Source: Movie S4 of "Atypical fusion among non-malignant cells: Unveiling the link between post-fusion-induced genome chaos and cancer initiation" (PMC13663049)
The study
The authors co-culture two populations of non-transformed human breast epithelial cells (M13SV1), one with H2B-mCherry and one with H2B-GFP, and select hybrid clones carrying both labels that arose by spontaneous cell fusion. They follow these clones from early (4-6) to late (20-22) passages, studying ploidy, DNA damage, cell division, gene expression and behaviour.

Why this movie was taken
It belongs to the single-cell fate tracking, in which individual hybrid cells and their daughters are followed through division. It appears to be an Incucyte overlay of phase contrast (grey) with the green and orange fluorescence channels; H2B labels chromatin, and yellow is where both labels overlap. One panel, a cropped field. For this tracking, cells were synchronised by double thymidine block and filmed with a 20x objective every 15 min for up to 72 h; whether this file keeps that frame interval is not stated. No clock or scale bar is visible in the frames seen. The clone and passage are not stated.

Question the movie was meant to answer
What happens to a hybrid cell and its daughters during and after mitosis?

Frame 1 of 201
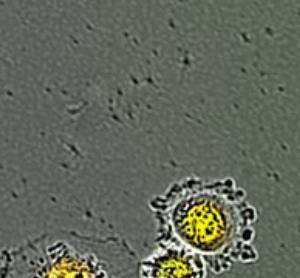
The cells here are M13SV1 breast epithelial hybrids, each descended from a fusion that pooled two parental genomes in one cytoplasm. Because they inherited both H2B-mCherry and H2B-GFP, both labelled histones are built into the same chromatin, so the overlapping signal marks a hybrid nucleus and lets its chromosomes be followed. Normally an epithelial cell duplicates its DNA and centrosomes once, rounds up, aligns its chromosomes on a bipolar spindle and splits them between two daughters. A fused cell starts with roughly twice the chromosomes and possibly extra centrosomes, so the test is whether it divides cleanly, missegregates, fails cytokinesis or dies.

The best-seen hybrid has a compact, phase-bright-rimmed body ringed by knobbly folds, probably membrane ruffles or blebs of an active actin cortex. Its H2B fills a broad, rounded area without a metaphase plate or separating chromosome sets, so it is most likely in interphase, though early mitosis cannot be excluded: dark granules overlie the chromatin and hide its texture. The rounding could equally reflect poor spreading or preparation for division. Two labelled neighbours lie partly outside the field; one has relatively more mCherry, suggesting that the reporter balance varies between hybrids. Open substrate beside them leaves room to spread.

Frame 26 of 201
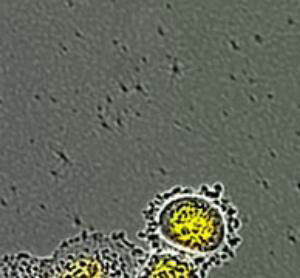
The mCherry-rich neighbour has probably divided, while the best-seen hybrid has stayed in interphase. Midway through the interval the neighbour drew in its spread margin and became a smooth, phase-bright dome, as a cell does when its cortex stiffens for mitosis. Two labelled bodies then lay side by side in its place, and both have since flattened behind broad, ruffled edges, as daughters do when they rebuild adhesions. Because the field edge cuts through them, segregation and cytokinesis were not seen, and a second cell moving in remains possible.

The best-seen hybrid kept its broad, undivided H2B area throughout, with no plate or separation, while its rim of folds was constantly remodelled, pointing to active actin turnover. That weakens the earlier idea that its compact shape was rounding for division: it is more likely a thick cell body inside a thin, ruffling margin. Its body now looks somewhat wider, which could reflect growth before mitosis or simply a change in shape.

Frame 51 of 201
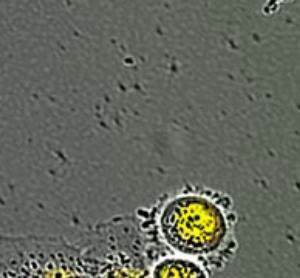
The best-seen hybrid is still in interphase: its H2B remains one broad, undivided area, off-centre beside granule-rich cytoplasm, with no plate or separation. Its body hardly widened, so the growth suggested earlier gets little support. It may be in a long interphase or arrested, but neither can be told yet. Its ruffled folds keep turning over without carrying it anywhere.

The mCherry-rich neighbours strengthen the case for an earlier division. Two separate, interphase-looking nuclei with similar reporter balance came into view side by side as the field drifted, as expected of sisters that inherited the same chromatin. They sit in flat, granular cytoplasm behind thin lamellae, one reaching the best-seen hybrid, so adhesion has been rebuilt, probably by actin-driven protrusion. The leading edge is notched between the two nuclei and a thin seam runs between them for several frames, which favours two sister cells over one binucleate cell. A smaller third H2B area shows briefly beneath them, perhaps another neighbour, a second nucleus or mis-segregated chromatin; too little of it is in view to choose.

The compact hybrid directly below becomes smooth, round and bright-rimmed late on, perhaps beginning to round for division, but no chromosome condensation is resolved.

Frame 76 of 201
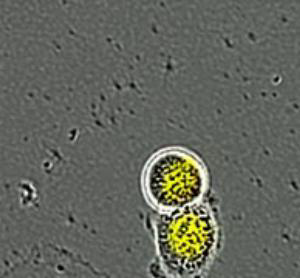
The best-seen hybrid has probably entered mitosis, ending the long interphase and making the earlier possibility of permanent arrest unlikely. Its folds kept remodelling for most of the interval. Late on it lost them within about two frames and became a smooth, strongly phase-bright sphere that has stayed round. Mitotic rounding would explain this: in other epithelial cells, CDK1 activity loosens adhesions while a contractile actomyosin cortex and osmotic pressure round the cell, making room for a spindle. The H2B first spread across most of the sphere, then withdrew from one side, consistent with condensed chromosomes moving after nuclear envelope breakdown. Granules and the bright halo hide any plate, so prometaphase is a guess. Detachment or early death could also round the cell, but there is no blebbing or fragmentation yet.

The hybrid directly below lost its smooth, round outline within a frame or two and refolded without dividing, so its rounding was brief and probably not mitotic. It is now granular and broader, with one undivided H2B area, probably in interphase, and still touches the rounded cell.

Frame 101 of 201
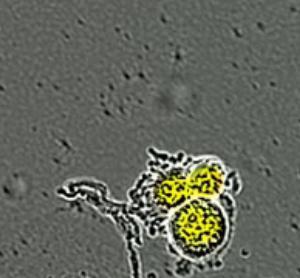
The rounded hybrid has divided, which supports mitosis over the detachment or early death considered earlier. After about ten frames as a sphere it lengthened and pinched at the waist with its H2B still one continuous area, and within two more frames became two bodies, each with its own H2B. An anaphase spindle probably pulled the chromosomes apart while an actomyosin ring drew in the cortex between them. Two poles and two H2B areas argue against a gross multipolar division, though lagging chromosomes or unequal segregation could be hidden by the granules.

Both products then lost their bright, tense outline and regrew folds, consistent with mitotic exit and renewed adhesion. The one beside open substrate has the broader ruffled margin, while its sister looks smaller and rounder from the first frames after the furrow closed. Their H2B areas remain pressed together, so abscission is unproven, and a late furrow collapse giving one binucleate cell is possible.

The hybrid below spread, then became round and bright-rimmed with undivided H2B, perhaps approaching mitosis, though a similar change earlier reversed. The folded strands now touching the daughters bound no cell sheet and resemble ribbons that drifted freely across bare substrate after the division, so they are probably shed membrane or matrix rather than a neighbour's lamella.

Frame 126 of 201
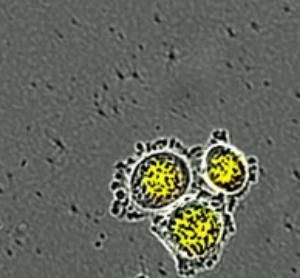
The two daughters have come apart, making the late furrow collapse into one binucleate cell considered earlier unlikely. All three hybrids first crowded together until their H2B areas nearly merged. The smaller daughter then moved out from its sister, their centre spacing growing by about half, and each now has its own rim and single H2B area, with ruffled membrane between them. Actin-driven pulling at their margins probably helped stretch the intercellular bridge and may have severed it, though a thin remnant would not be resolved.

The daughters look unequal: the larger surrounds its H2B with a wide belt of granular cytoplasm, while the smaller is mostly filled by its H2B. Cytoplasm may have been shared unevenly, but differences in spreading could mimic this, and the H2B areas do not measure DNA content. Both remain thick and ruffled without fragmentation, so they appear alive.

The hybrid below again lost its rounded outline and respread undivided, so its rounding was probably not mitotic. A flat neighbour did the opposite: spread and granular until a few frames ago, it pulled back within one frame to a bright edge trailing radial retraction fibres, as the first neighbour did before it became two. It has probably rounded for mitosis, but only its margin was in view and its chromosomes were not.

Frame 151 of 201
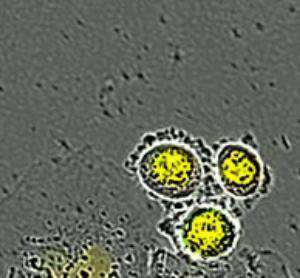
The two daughters have settled into interphase as separate cells, so the division looks complete. Each keeps one undivided H2B area inside its own rim, and neither re-fuses, divides or fragments. Their size difference has persisted, making momentary spreading a weaker explanation and unequal cytoplasmic sharing a stronger one. Even so, the smaller daughter now shows a clearer cytoplasmic belt around its H2B. Their ruffles keep remodelling without carrying them far, probably because adhesion to the substrate is weak.

The hybrid below rounded, respread and has rounded again, its H2B now drawn away from part of its margin. That resembles the mother before division, but repeated reversals favour cortical contraction unless it divides.

Two ruffled lamellae meanwhile spread in side by side from where the flat neighbour had rounded, then thinned as they passed the cluster. Dim H2B followed in granular cytoplasm, a pair of areas behind the larger lamella and another area behind the smaller, probably because flat nuclei spread their chromatin thinly. Two daughters re-adhering after mitosis would explain this, although that division lay outside the field and cells could have crawled in from elsewhere. With no clear border inside the pair, a binucleate cell, a lobed nucleus or adjacent cells all remain possible.

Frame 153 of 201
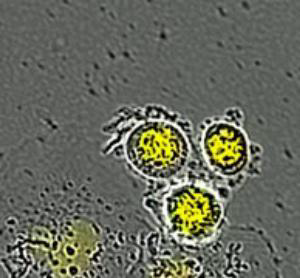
The larger daughter has gained no ground, although a thin, folded sheet about one cell diameter long briefly hung from it over open substrate. The sheet appeared whole within one frame, joined to the cell by a few fine strands, and by the next lay as shorter folds against its flank. Its double-edged strands match ribbons that earlier drifted over bare substrate with no cell attached, so a scrap of shed membrane or matrix snagged on the daughter's surface explains it best. A lamellipodium-like sheet pushed out by branched actin and then pulled back is possible. It carried no visible H2B, so it was not a dividing fragment. The cell body did not follow it, and its spacing from its sister stayed about the same.

Both daughters keep single H2B areas and look to be in interphase. The hybrid below stays round and undivided, too briefly to tell mitosis from cortical contraction. The flat cell's paired H2B areas persist, and the second granular, labelled flat area stays in view beside it.

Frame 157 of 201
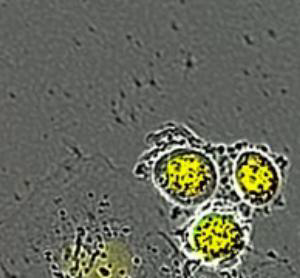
The two daughters remain in interphase and are now touching through their ruffles rather than migrating. Beaded membrane folds have filled much of the gap between them, while each keeps one undivided H2B area inside its own rim, so this is probably ruffles meeting, not re-fusion. The folded ribbon on the larger daughter has been drawn into a layered cap over its free side. A snagged scrap being gathered by the moving cortex would explain this, though the cell's own failed protrusions may add to it; either way, the cell body gains no clear ground.

The hybrid below stays round and strongly bright-rimmed, with its H2B still one broad area and no plate or separation, so mitosis remains possible but unproven. A GFP-only fringe along one side of its H2B is more likely channel misalignment than lost H2B-mCherry, since the larger daughter shows a weaker fringe on the same side. The flat cell's paired H2B areas persist.

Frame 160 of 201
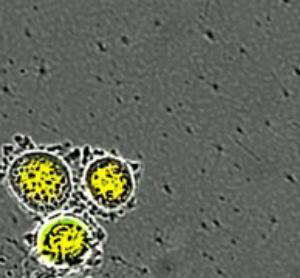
The two daughters are holding position in interphase, each with one undivided H2B area. The jump across the field is the whole view shifting: specks on the substrate moved with both sisters, and their centres kept about the same spacing. The larger daughter's layered cap disappeared within a frame or two, leaving short knobs, as expected if most of it was a loosely attached scrap; no spread edge was left behind. The smaller daughter became rounder and slightly wider, narrowing the gap, probably through relaxed cortical tension or modest growth; a clear rim still separates it from its sister.

The hybrid below stays round, bright-rimmed and undivided, so mitosis remains unproven. Its GFP-richer crescent has become more distinct but stays on the side where it was before. This cell carries relatively more H2B-GFP than the daughters, so a small, fixed channel offset would show most strongly here; loss of H2B-mCherry cannot be inferred. The flat cell has left view with the shift, so its fate is unknown.

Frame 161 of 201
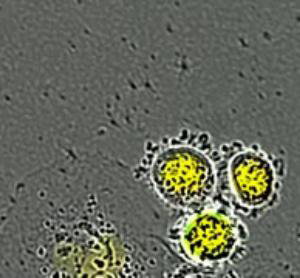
The flat cell is still alive and spread, settling the question of its fate: it left view only because the field had shifted, and the field has now shifted back, carrying specks and cells together. Its dim, paired H2B areas sit among granules behind a broad, faintly edged lamella, so it has kept its adhesion while the rounded hybrids nearby have not spread. No border is resolved between the pair, so one binucleate cell and adjacent sisters both remain possible.

The daughters remain in interphase, each with one undivided H2B area and their spacing almost unchanged. The smaller has become narrower again, so its earlier widening was probably a brief cortical relaxation rather than growth. The larger now carries short, beaded folds around its free side, still without a spread edge.

The hybrid below stays round, with no plate or separation. Its GFP-richer crescent looks thinner but keeps to the same side, which fits a small channel offset in a thick cell better than loss of H2B-mCherry.

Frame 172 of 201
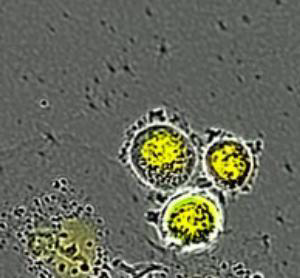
The daughters stay in interphase, each with one undivided H2B area and its own rim. In the larger, H2B now sits toward the free side, with granule-rich cytoplasm gathered opposite, beside the neighbouring hybrid. This probably reflects the cytoskeleton positioning the nucleus off-centre, although a tilted, thick cell could look the same. Both daughters' short folds keep turning over without producing a spread edge.

The hybrid below briefly drew a loose membrane veil toward the daughters, then lost most of it and became a smoother, brighter-rimmed sphere. Cortical tension has probably risen, but its H2B stays undivided with no plate, so delayed mitosis and non-mitotic contraction both remain possible. Its GFP-richer crescent persisted on the same side while the smaller daughter intermittently showed an mCherry-richer fringe on the opposite side, as a channel offset would produce.

The flat cell stays spread, its paired H2B areas still dim and without a visible border.

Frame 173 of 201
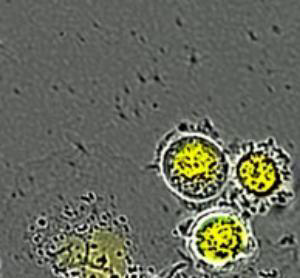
The smaller daughter has pushed out membrane around much of its free side, where short folds have become a deeper, knobbly belt. Its cell body narrowed slightly as the belt grew. Actin-driven ruffling, with some cell contraction, probably explains this better than spreading, because the belt forms no smooth lamella. Both daughters still look to be in interphase, each with one undivided H2B area and their spacing nearly unchanged; the large displacement is shared by substrate specks.

The hybrid below moved slightly away from its neighbours and its bright halo thinned, with folds still at its sides. It shows no plate or chromosome separation, so mitosis remains unproven. A faint GFP-rich fringe also appears on the same side of the larger daughter, further supporting channel offset.

In the flat cell, a thin dark cleft now separates the dim H2B areas. It favours separate nuclei or deep lobes over one smooth nucleus, but in a single frame it cannot be distinguished from a border between sister cells.

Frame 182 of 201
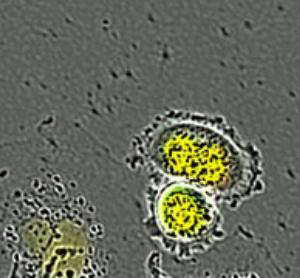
The two daughters appear to have merged again into one cell, undoing their division. They first drew together, their centre spacing falling by about a fifth in one frame until their rims touched. In the next frame those rims had vanished and a single smooth, bright outline enclosed both H2B areas. That outline then persisted, which makes simple crowding less likely, although tightly pressed or overlapping cells cannot be excluded without a membrane marker. A surviving intercellular bridge may have reopened and let cortical tension draw the bodies together, or two fully separated sisters may have fused. Either corrects my earlier view that division was complete and re-fusion unlikely.

The H2B areas at first met at a dark cleft, which then became hard to see as they pressed together. This suggests a binucleate cell with the sisters' chromatin pooled again: their combined area is about the sum of the two, and nuclear fusion is unproven. Folds regrew around the shared margin, so the cell appears alive.

The hybrid below remains round and undivided, its folds returning, so mitosis is still unproven. The flat cell's cleft persists, supporting separate nuclei, deep lobes or adjacent sisters over one smooth nucleus.

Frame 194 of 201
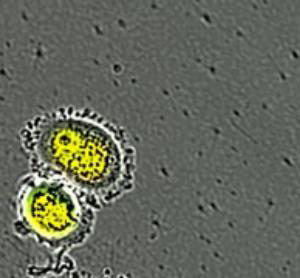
The merged daughters have remained one cell, which strengthens the case for re-fusion over brief crowding. A single outline has enclosed both H2B areas throughout, and granular cytoplasm surrounds them with no rim between, as expected if their cytoplasm is now shared. The chromatin still forms two broad lobes with an intermittent notch between them, favouring two nuclei pressed together or overlapping, although one lobed, fused nucleus cannot be excluded. The pooled cell would thus regain about the DNA content its mother had at division, which could leave it polyploid with extra centrosomes, but H2B area does not measure this. A round dark spot persists in one lobe, perhaps a nucleolus or an overlying vacuole. The beaded folds now ring the shared margin evenly, so the cortex is active without spreading.

The hybrid below keeps a thick, bright-rimmed body with undivided H2B, but it has become somewhat oval and has grown a broad ruffled veil along its free side. Renewed protrusion argues against mitotic delay and for a contractile or poorly adherent interphase cell. The flat cell kept its paired H2B areas until the field shifted again.

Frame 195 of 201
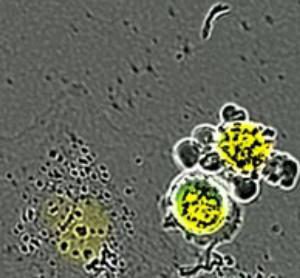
The merged daughters have abruptly begun to die, probably by apoptosis. Within one frame their shared body shrank and lost its even belt of fine folds, and large, smooth, H2B-free blebs swelled out on several sides. In apoptotic fibroblasts, caspase cleavage activates ROCK1, and this is needed for the forceful contraction and blebbing of the dying cell (PMC8087448); the same machinery probably squeezes cytoplasm out here where membrane detaches from the cortex. The two chromatin lobes are now one compact H2B mass filling most of the remaining body. This fits collapse of a single cell better than two separate sisters, so it supports re-fusion. Chromatin condensation is likely, but no nuclear fragments are resolved; violent blebbing on entry into mitosis or a lytic death cannot yet be excluded. Failed division may have triggered death through DNA damage or p53, but that is a guess.

The hybrid below touches the blebs yet stays intact and undivided, so the collapse is not shared. The flat cell, back in view with the field shift, keeps its adhesion and its paired H2B areas with the cleft.

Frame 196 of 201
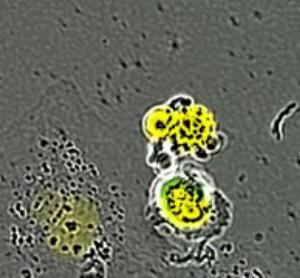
The merged cell is still being torn about by its contracting cortex, and its chromatin no longer forms one mass. The large H2B-free blebs have mostly been pulled back or lost, and smaller ones have replaced them. Such rapid turnover needs working actomyosin, so it favours apoptosis over passive lytic swelling. A smooth, round, H2B-filled lobe now bulges beside the larger granular mass, probably because contraction has squeezed a nuclear fragment, or histone leaking from a ruptured nucleus, into a bleb. It could instead be one sister's nucleus separating again, so the single compact mass was weaker support for re-fusion than I suggested.

Relative to its neighbours, the whole body has swung round to sit above the hybrid below, as expected if its adhesions are failing. That hybrid stays round, with undivided H2B and a persistent side veil, so it has not joined the collapse. The flat cell remains spread, its paired H2B areas unchanged.

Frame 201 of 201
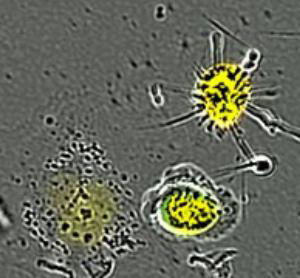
The merged cell has passed from blebbing into the disassembly phase of apoptosis. Its large blebs were mostly gone within about two frames, then spikes shot out on nearly all sides and grew longer than the body. By the end some carry beads, and a small beaded fragment lies apart. The cell had never spread, so retraction fibres cannot easily explain spikes this long. In other apoptotic lines, including HeLa and MCF7 series, rapid, irregular deaths often show microtubule spikes (PMC5713361), and this is probably similar. The beads are harder to place: beaded strings that shed nucleus-free vesicles are known from apoptotic monocytes but were not found in the squamous and cervical epithelial lines tested (PMC4490561). The spikes and beads show no visible H2B, so mainly membrane and cytoplasm are being shed.

The H2B lobe shifted around the body before merging into one rounded mass, favouring squeezed chromatin or leaked histone over the separating sister nucleus I considered earlier. The mother's lineage thus ends in division, probable re-fusion and death, though what triggered death is unseen.

The hybrid below survives undivided, and its veil widens from one side to most of its margin, so its rounding never produced a division. The flat cell stays spread.

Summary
Both H2B reporters mark the pooled chromatin of cells descended from a fusion, so a hybrid's chromosomes can be followed through division. The tracked hybrid stayed in interphase for about 69 frames, ruffling without spreading, then rounded by frame 71 as mitotic cells do when cortical tension rises. About ten frames later it elongated, furrowed and formed two bodies, each with H2B (frames 80-82). The daughters moved apart by frame 126 and stayed single-nucleated, unequal in size and poorly spread through frame 173. Then they drew together, and at frame 175 one outline enclosed both H2B areas, so they had probably re-fused. At frame 195 the merged body shrank and blebbed, and by frame 201 it bore long, partly beaded spikes, probably apoptotic disassembly. If frames are 15 min apart, division came at about 20 h, separation by about 31 h, merging at about 43.5 h and death from about 48.5 h. A neighbouring hybrid rounded repeatedly without dividing. Flat neighbours probably divided at the edge of view and respread; both kinds survived.

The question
The movie answers it partly. After mitosis, this hybrid's two daughters separated, probably re-fused, and died together. Division into two is clear (frames 79-82), as is the final collapse (195-201). Re-fusion is well supported by the lasting shared outline (175-194) but not proven: no membrane marker excludes tightly overlapping sisters, and a hidden bridge could mean that abscission never finished. Granules hide the metaphase plate, so lagging chromosomes, missegregation and chromatin bridges cannot be judged, and H2B area does not give ploidy. Apoptosis rests on shape alone. One lineage cannot show how common this fate is, nor that re-fusion caused death.

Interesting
1. The sisters merged about 50 frames after appearing separate and about 94 after furrowing. A persistent bridge may have reopened, or hybrids may remain fusion-competent. Merging is likely; its mechanism is open. A membrane reporter, a midbody marker and photoactivated cytosolic protein in one sister would show whether the cytoplasm was still continuous beforehand.

2. Death began about 20 frames after merging, some 5 h at 15 min per frame. Extra centrosomes could activate the PIDDosome-p53 pathway, or DNA damage inherited from mitosis could be responsible; this is a guess from timing. Caspase and p53 reporters, caspase inhibition and PIDD1 knockout, compared between merged and unmerged sisters, would test it. Tubulin imaging and nocodazole would show whether microtubules support the spikes, whose beads resemble those of dying monocytes rather than the epithelial lines tested elsewhere (PMC4490561).

3. The neighbouring hybrid rounded and respread repeatedly and ended ruffled and undivided, while flat neighbours rounded with retraction fibres near frames 12 and 122, each time followed by two spreading cells or lamellae. If these are one lineage, which the field edge hides, its divisions lay about 110 frames apart. Retraction fibres and respreading may thus separate mitotic rounding in well-attached hybrids from cortical contraction in weakly attached ones. A FUCCI or cyclin B1 reporter would test that; ROCK inhibition and paxillin imaging would test tension and adhesion.

